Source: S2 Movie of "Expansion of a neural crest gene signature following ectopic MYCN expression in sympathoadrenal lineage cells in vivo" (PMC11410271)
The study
Neural crest cells give rise to sympathoadrenal precursors, which form sympathetic ganglia. The authors express EGFP-tagged human MYCN in sympathoadrenal cells of zebrafish and ask what it does to their early development. Larvae expressing EGFP alone are the controls.

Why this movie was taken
It is the control, a living anaesthetised dbh:EGFP; sox10:mRFP larva without MYCN, mounted in agarose at 28°C. Green is EGFP driven by dbh, a sympathoadrenal lineage marker. Magenta is membrane-bound RFP driven by sox10, a neural crest marker. One panel shows both channels merged, by confocal microscopy with a 20x objective. The authors' region of interest is the superior cervical ganglion, the first-formed and most anterior sympathetic ganglion; it is not labelled in the frames. Filming runs from about 70 to 118 hours post fertilization; the printed clock runs from 0 to about 47 h 13 min over 74 frames (about 39 min apart on average). Scale bar 70 µm.

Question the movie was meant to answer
Where are the green and magenta signals in a control larva, do they overlap, and does either change over these two days?

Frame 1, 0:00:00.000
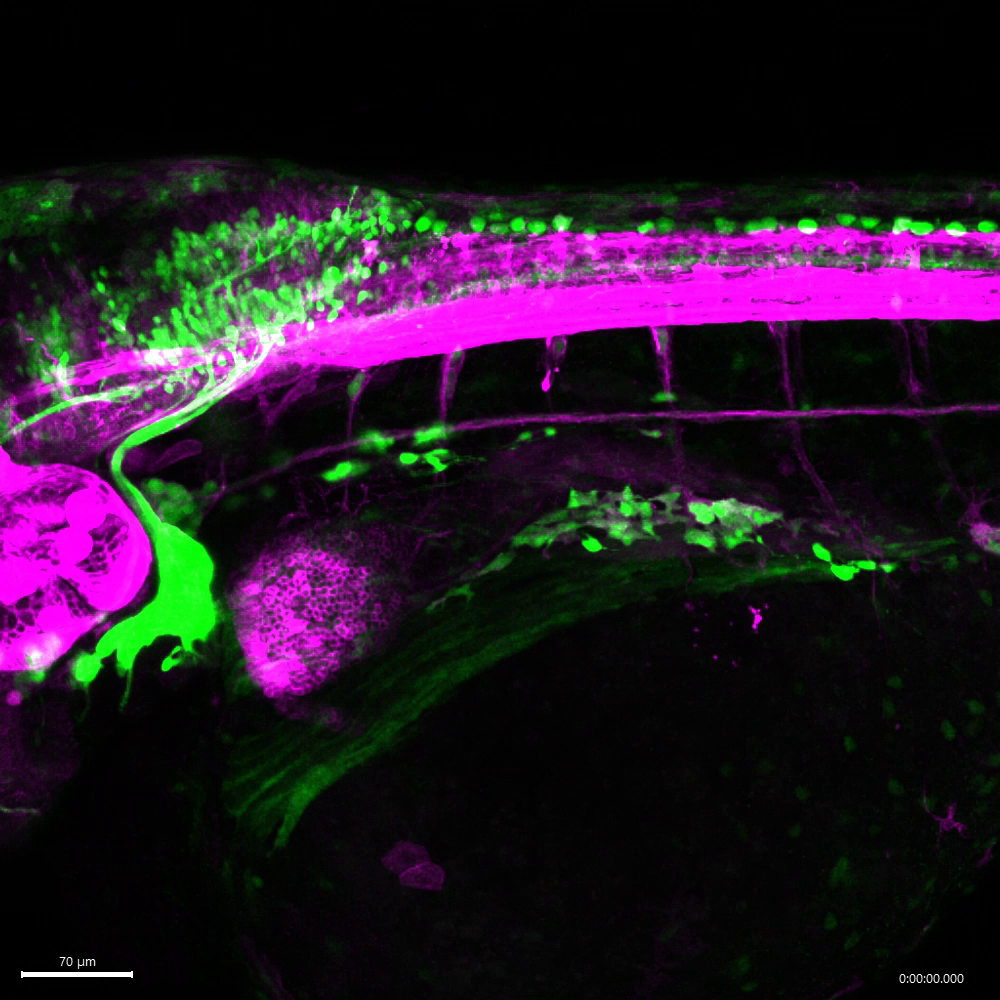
The system is the neural crest of a larva at about 70 hours, seen from the side with the head at the left. Crest cells normally migrate ventrally from the neural tube, and those near the dorsal aorta become sympathoadrenal precursors. They then switch on dbh, whose enzyme makes noradrenaline, and gather into ganglia. This larva lacks MYCN, so it sets the normal baseline for that step.

sox10:mRFP marks much more than young precursors. It fills the spinal cord, probably in oligodendrocyte-lineage and other cells, as well as the ear epithelium, the segmental spinal nerves and the posterior lateral line nerve, probably in their glia. It also outlines a honeycomb of cells behind the ear, perhaps pectoral fin cartilage.

The dbh reporter is also broad. It labels hindbrain neurons, a row of dorsal spinal cord cells, and a thick nerve running behind the ear to a large ganglionic mass, probably vagal and not sympathetic.

Below the notochord region, scattered dbh-positive cells and a larger angular cluster already carry EGFP. The authors' isolated view of this larva's superior cervical ganglion (S3 Movie) shows the small cells at the front of the lateral line nerve, not the angular cluster. Those cells are EGFP-bright but still hold a little mRFP above their surroundings, as expected if sox10 is falling during differentiation and membrane RFP lingers. The angular cluster carries signal in both channels, and the brightest overlap is in hindbrain tracts, where stacked layers can mimic co-expression.

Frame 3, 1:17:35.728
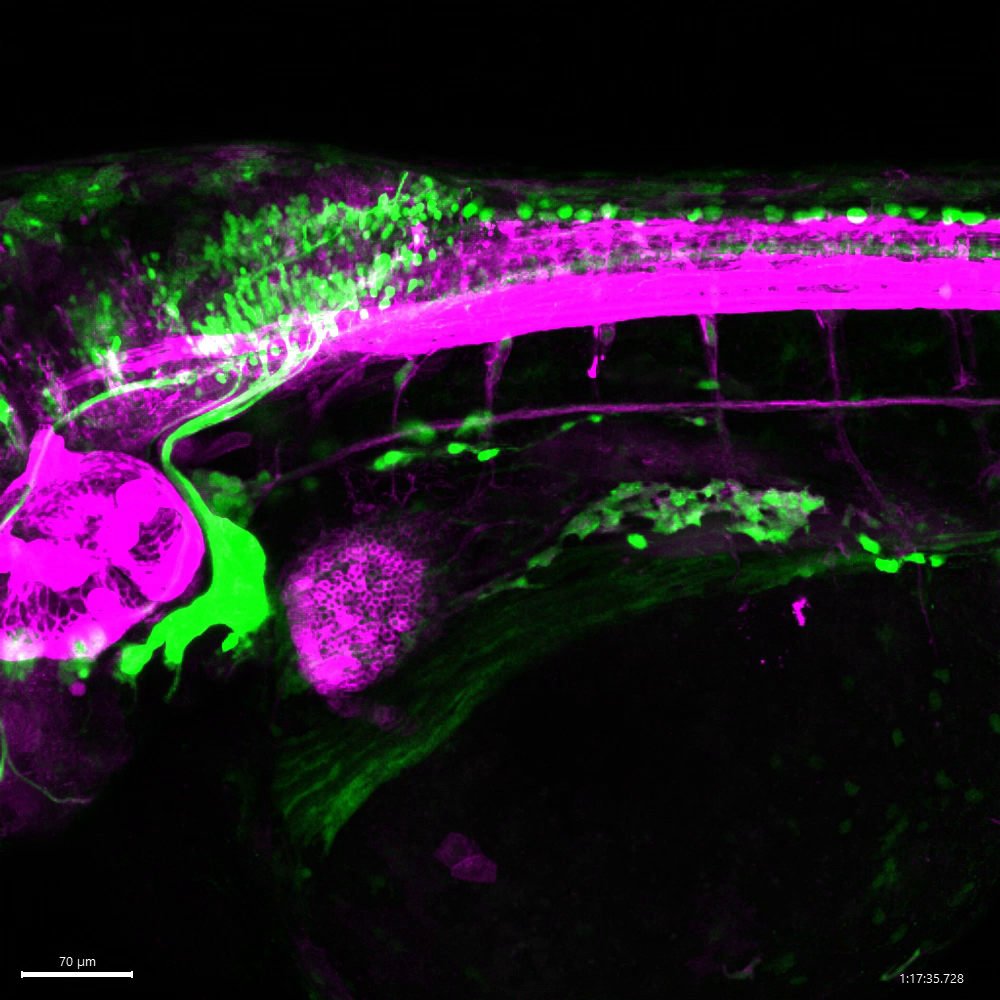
The larva's sympathoadrenal pattern holds over these 78 minutes, which is expected of cells that are already specified and acquire neuronal features over many hours. The whole larva shifted tailward in its mount, bringing more of the head into view. Relative to the body, the small dbh-positive cells beside the lateral line nerve keep their spacing, so there is no evidence of migration or of a dividing cell. EGFP persists in them with little mRFP.

The clearest change is in the angular cluster below. Its spiky, partly separate cells now form a more continuous mesh, while the nearby single cell holds its place. The cells may be spreading and making contacts, though a slight change in body tilt or focal depth could do the same. Motile stellate cells would also fit a pigment or mesenchymal identity, so this cluster alone should not be taken as the ganglion.

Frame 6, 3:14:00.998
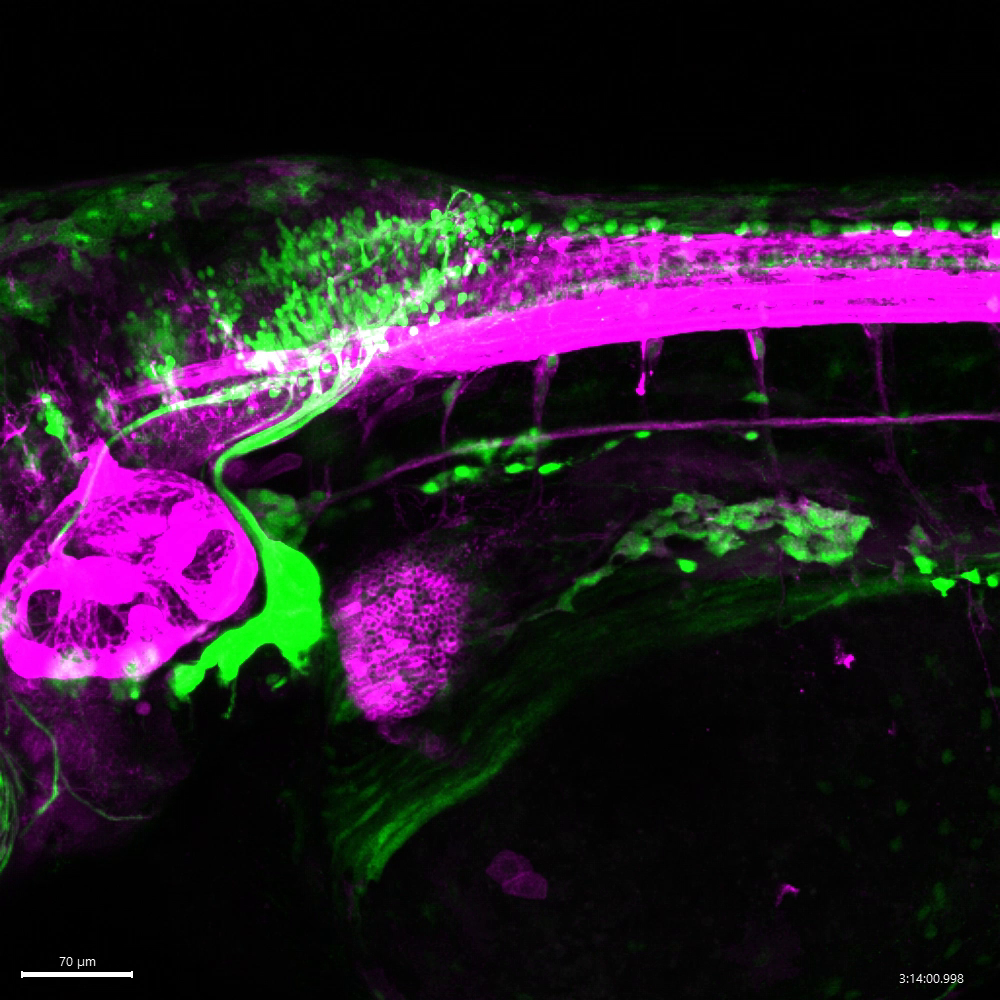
The presumed sympathoadrenal cells remain differentiated and largely settled. The small dbh-positive cells near the lateral line nerve and those at the tailward end of the chain keep their EGFP, gain no obvious mRFP and stay in place relative to the body, which has again drifted tailward. One exception is the headmost bright cell body, formerly elongated and lobed, which now appears as two bodies about 20 µm apart. The lobes drift apart gradually and none rounds up first, so two neighbours separating is likelier than one cell dividing, although sampling every 39 minutes cannot settle this.

The angular cluster keeps remodelling: its spiky cells have become smoother, packed and tile-like at the tailward end. Such fast rearrangement over two hours still fits pigment or mesenchymal cells as well as ganglion cells.

Over the yolk, a few sox10:mRFP cells are truly motile, changing between branched and compact shapes and appearing in new places. They lack EGFP, so they are probably migrating pigment-lineage cells, or macrophages carrying mRFP debris.

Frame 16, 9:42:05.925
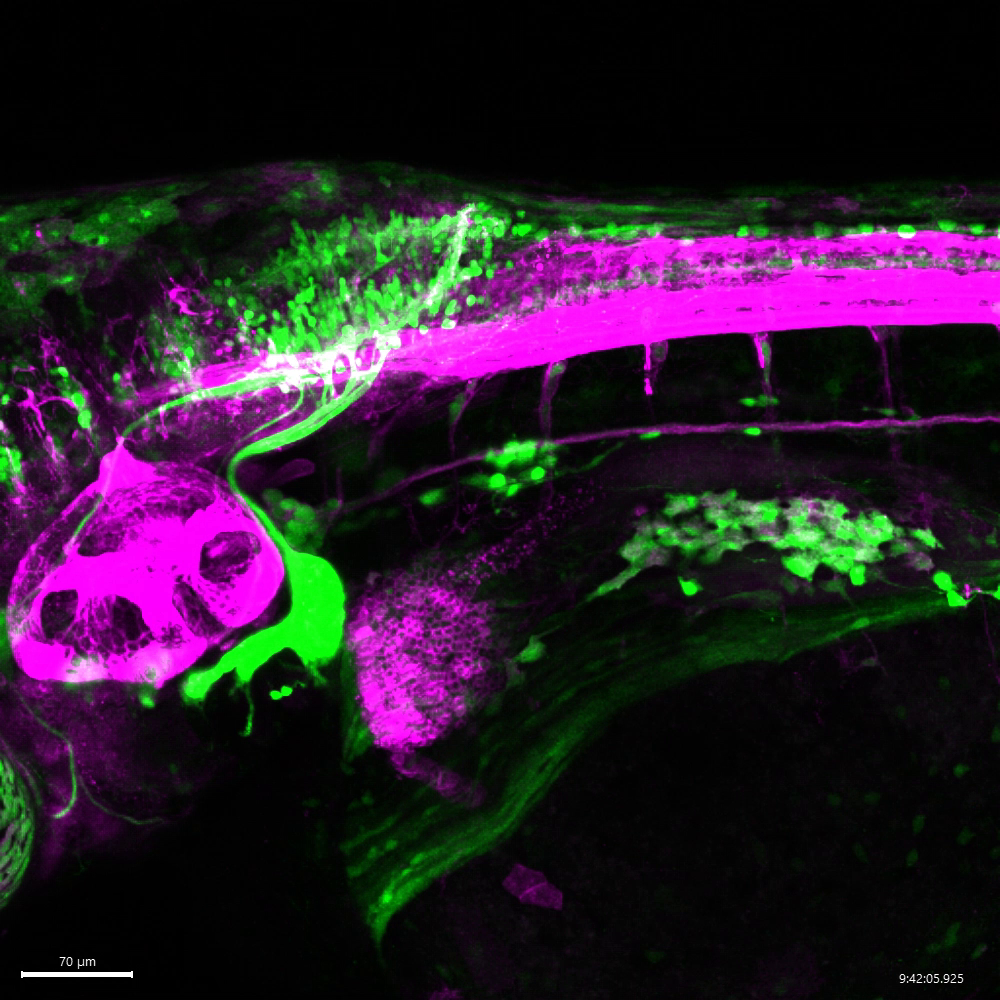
The dbh-positive cells at the front of the lateral line nerve are condensing into a ganglion. Two loose patches beside the nerve merge into one clump, and the row just below becomes rounder and more closely grouped, with one cell left behind on the headward side. The change is gradual, suggesting that cells tighten their contacts; new cells could also be joining. Late in the interval a fine process with a bright tip extends ventrally from the lower cells, probably an early axon with its growth cone, so the cells are differentiating as they gather. They keep only a little mRFP. Their position and compactness fit the superior cervical ganglion better than the angular cluster does.

That lower cluster has thickened into knobbly, closely packed cells and withdrawn much of its headward strand. The single dbh-positive cell beneath it sinks about 10-15 µm away from the lateral line nerve.

Below the presumed vagal ganglion, a fine process lengthens, probably as an axon grows toward its target. Beside it a detached bright cell rounds up, then becomes two-lobed by the end, so it may be dividing. In the hindbrain, branched sox10:mRFP cells appear and change shape, as expected of oligodendrocyte precursors, and mRFP now coincides with the dorsal EGFP tract, perhaps through glial contact.

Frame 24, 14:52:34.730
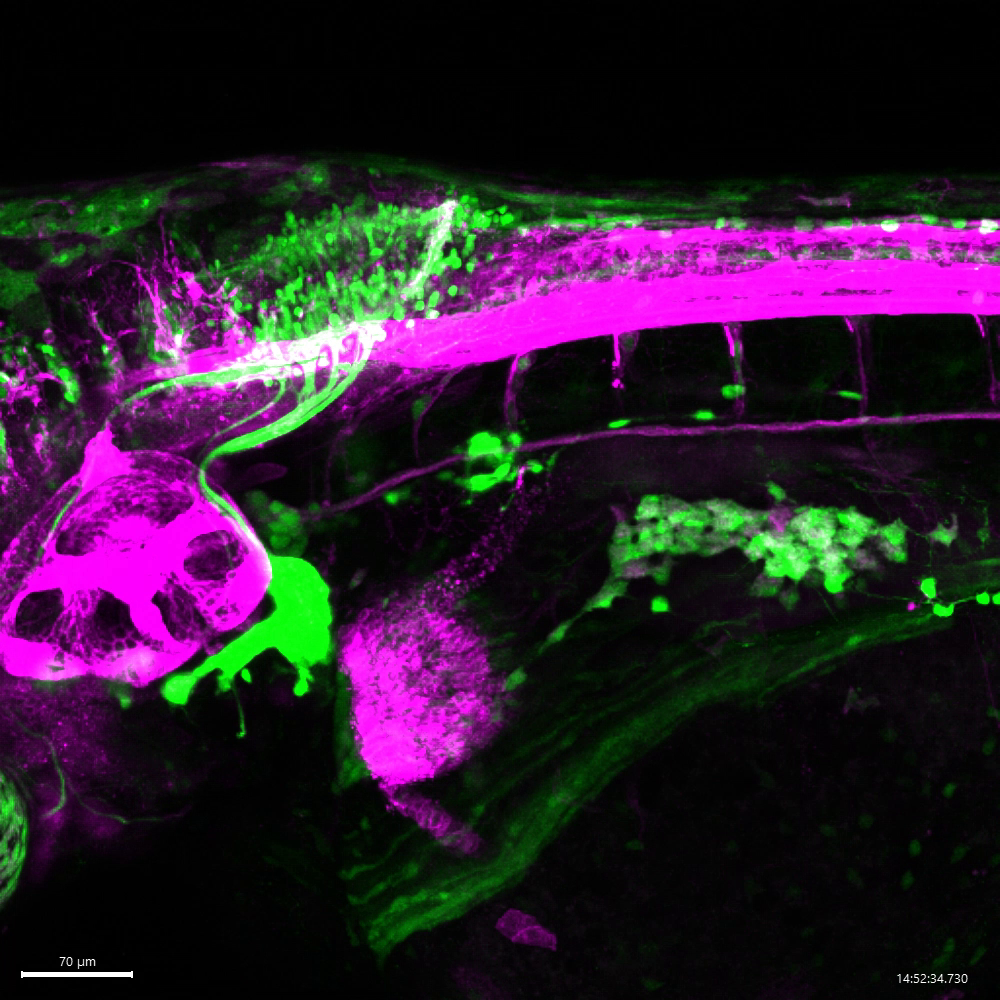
The presumed sympathetic knot keeps compacting and sends out processes. Its dbh-positive cells, loosely grouped five hours ago, now form one bright rounded clump against the lateral line nerve and a tighter bright group just below, with small cells trailing tailward. From the lower group, fine dbh-positive processes reach ventrally to about 40 µm below the nerve, some ending in a knob, probably axons tipped by growth cones. I see no clear division. mRFP stays faint within the cells. A bright mRFP-positive body beside them changes place between samples, so it is probably a motile cell, not a nerve branch.

Below the presumed vagal ganglion, the two lobes of the detached bright cell part into two cells within about two hours. One reaches the ganglion's tailward lobe and can no longer be told apart from it, while the other moves up under its lower edge. They may be daughters of one late-joining neuroblast, a faster process than the knot's slow condensation.

The angular cluster re-extends its headward strand toward the fin, so the withdrawal I noted was temporary. Such reversible reach again suits pigment or mesenchymal cells. The new pale rim where the nerve borders the ear follows a body shift and is probably stacking, not new co-expression.

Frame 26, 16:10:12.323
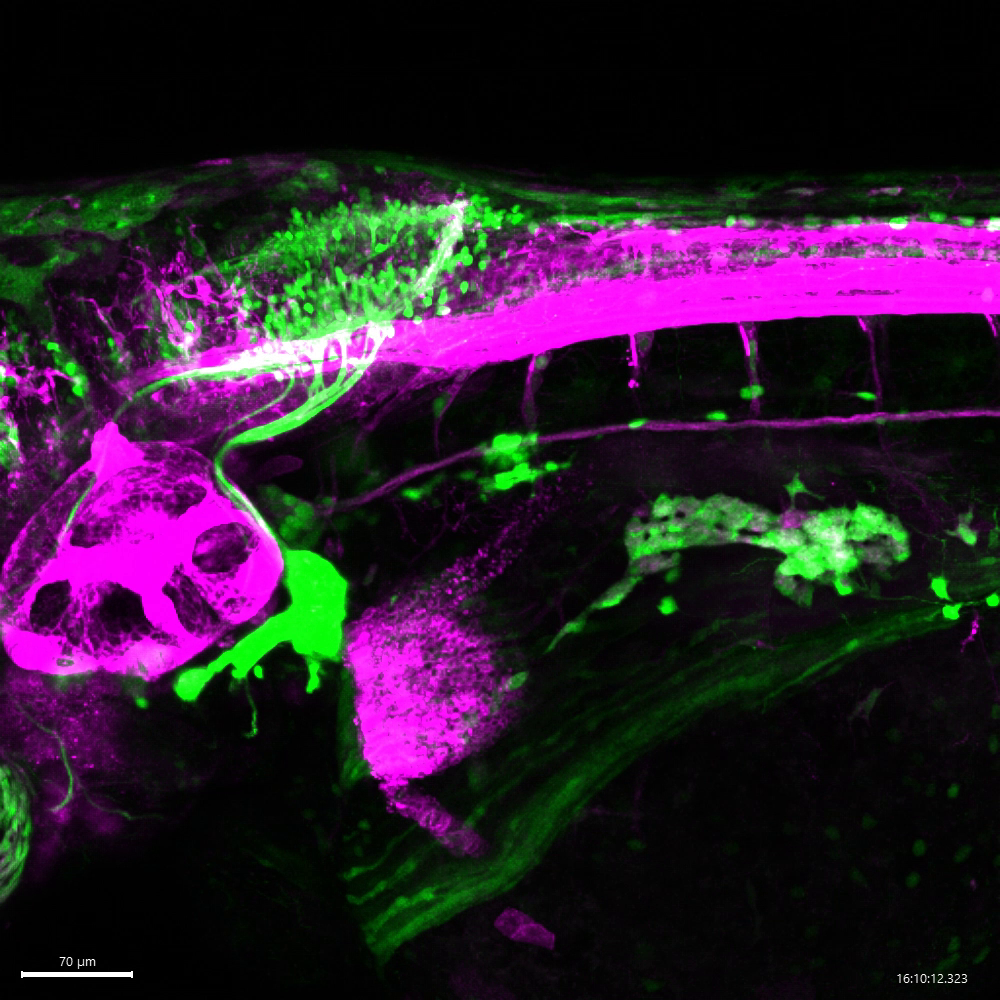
The presumed sympathetic knot is still rearranging rather than simply tightening. The rounded upper clump has flattened along the lateral line nerve, while the group just below now looks fuller and more continuous, with small cells still trailing tailward. Its dbh-positive cells are probably sliding over one another as contacts mature, though a small body rotation could contribute; I see no clear division or departure. They keep EGFP with little mRFP, and the mRFP-positive body beside them has gone, as a passing motile cell would.

The angular cluster changes faster: its knobbly cells merge into a smoother sheet, its strand draws back from the cell near the fin, and a stellate cell above extends arms. This again fits pigment or mesenchymal cells.

Near the tailward dbh-positive cells, a compact mRFP-positive body gives way to a branched one farther along, perhaps the same migrating cell. The vagal-side axon barely lengthens, so its growth has slowed or it is leaving the imaged depth.

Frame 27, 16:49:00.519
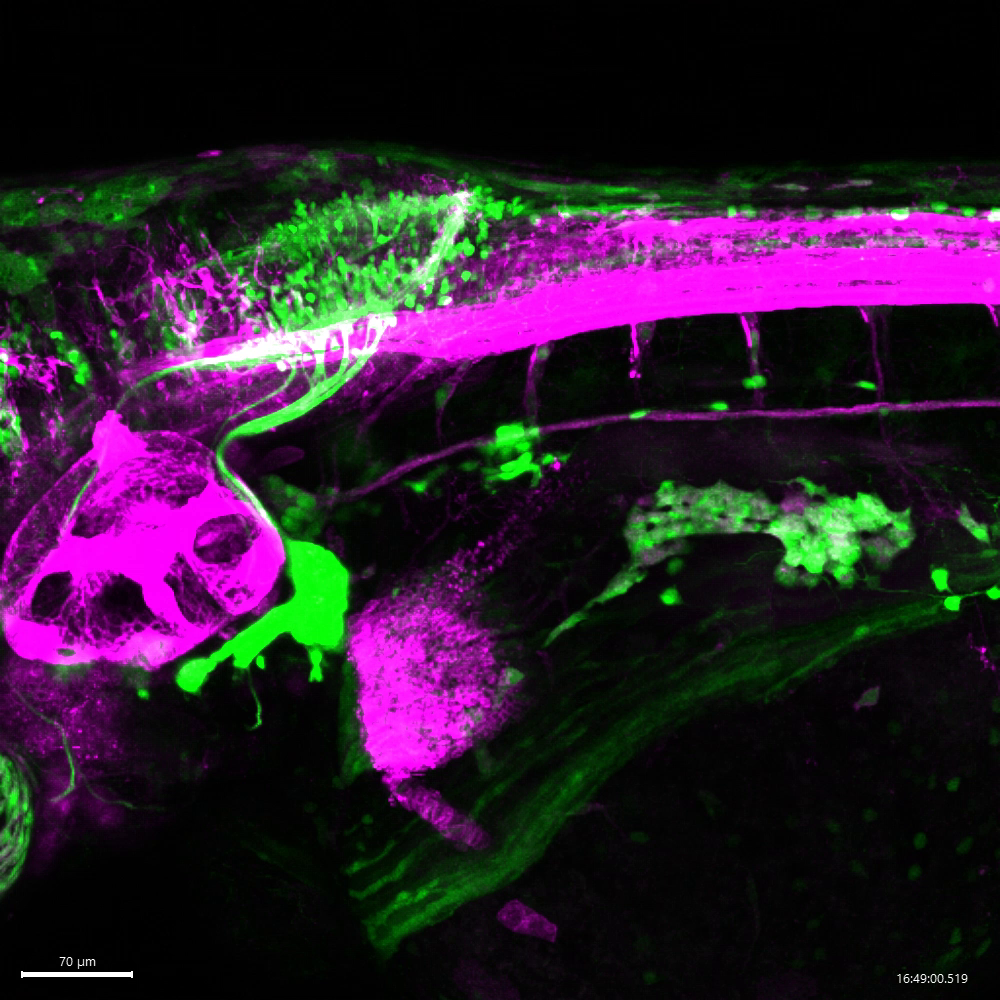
The presumed sympathetic lineage stays settled while the angular cluster's cells keep moving. The stellate dbh-positive cell that stood above the cluster has lost its gap of about 10 µm and now lies stretched along the upper margin. Relative to the lateral line nerve it moved down, so body drift alone does not explain this. The margin has become spikier, and a nearby stellate cell has become spindle-shaped. Crawling and joining within 39 minutes fit pigment or mesenchymal cells.

In the knot, the upper clump has rounded up again, while the group below looks streakier, so the flattening I noted was transient. A small mRFP-positive body now abuts its tailward end, separate from the EGFP; such intermittent contact suggests a motile cell or shifting depth, not renewed sox10 activity.

The tailward dbh-positive cells hold position and fine processes, which favours a neuronal identity. The vagal-side axon does not clearly lengthen.

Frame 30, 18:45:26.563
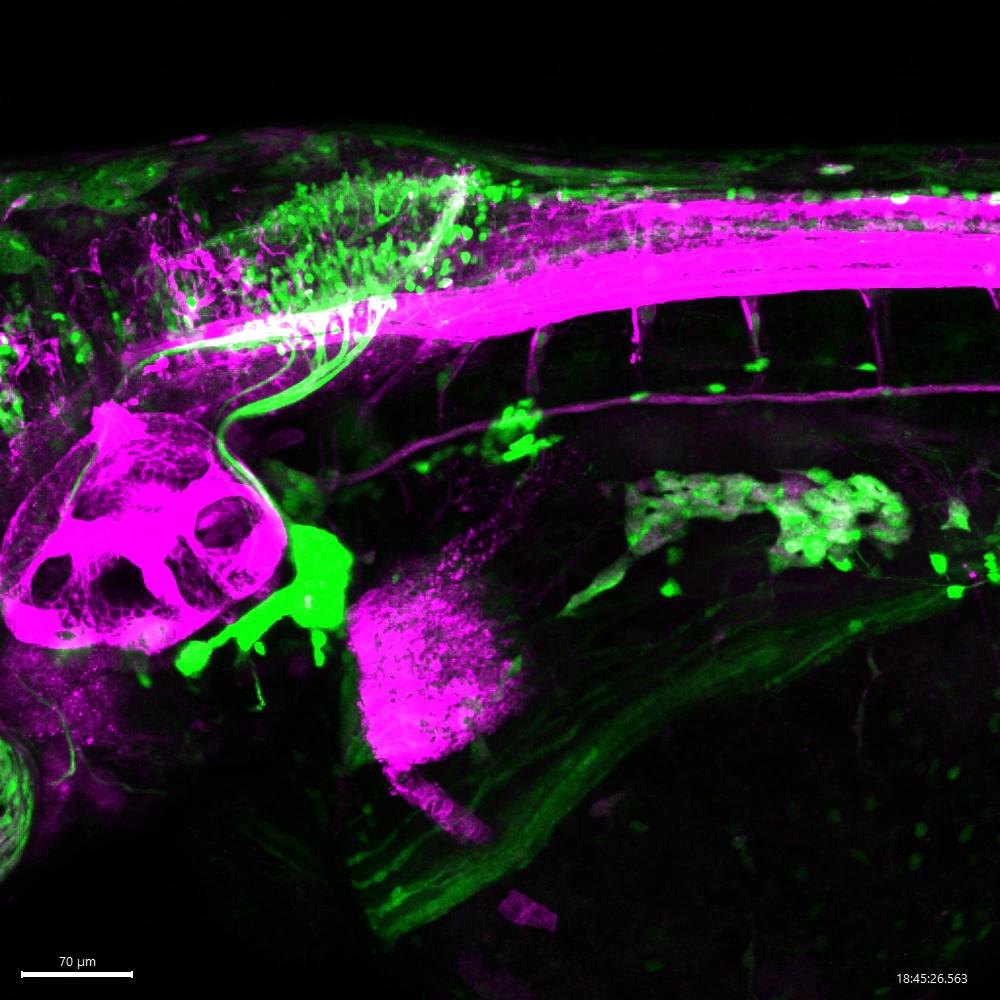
The presumed sympathetic cells stay differentiated while their knot keeps loosening and tightening. Its upper clump opens small gaps between cells, and the group just below draws out tailward along the nerve's lower side while holding its ventral processes. EGFP is retained, and the lower cells still show weak mRFP, also marked as overlap in the authors' isolated ganglion (S6 Movie), so the RFP label has not yet been lost. I see no clear division. The mRFP-positive body at the knot's end has gone, favouring a passing cell or depth change. The dbh-positive cells along the spinal and lateral line nerves hold position.

The angular cluster remodels more. Its strand pulls back from the fin by roughly 12 µm, and a gap opens within its tailward lobe and persists, so adhesion there is probably weak. One cell on its upper margin stays mRFP-rich and EGFP-poor throughout, so reflection alone cannot explain the cluster's mixed signal; some cells probably express the reporters at different levels, consistent with a pigment-lineage mixture.

Over the yolk, a faint cell stretches from compact to a long spindle, probably crawling. The vagal-side axon still does not lengthen.

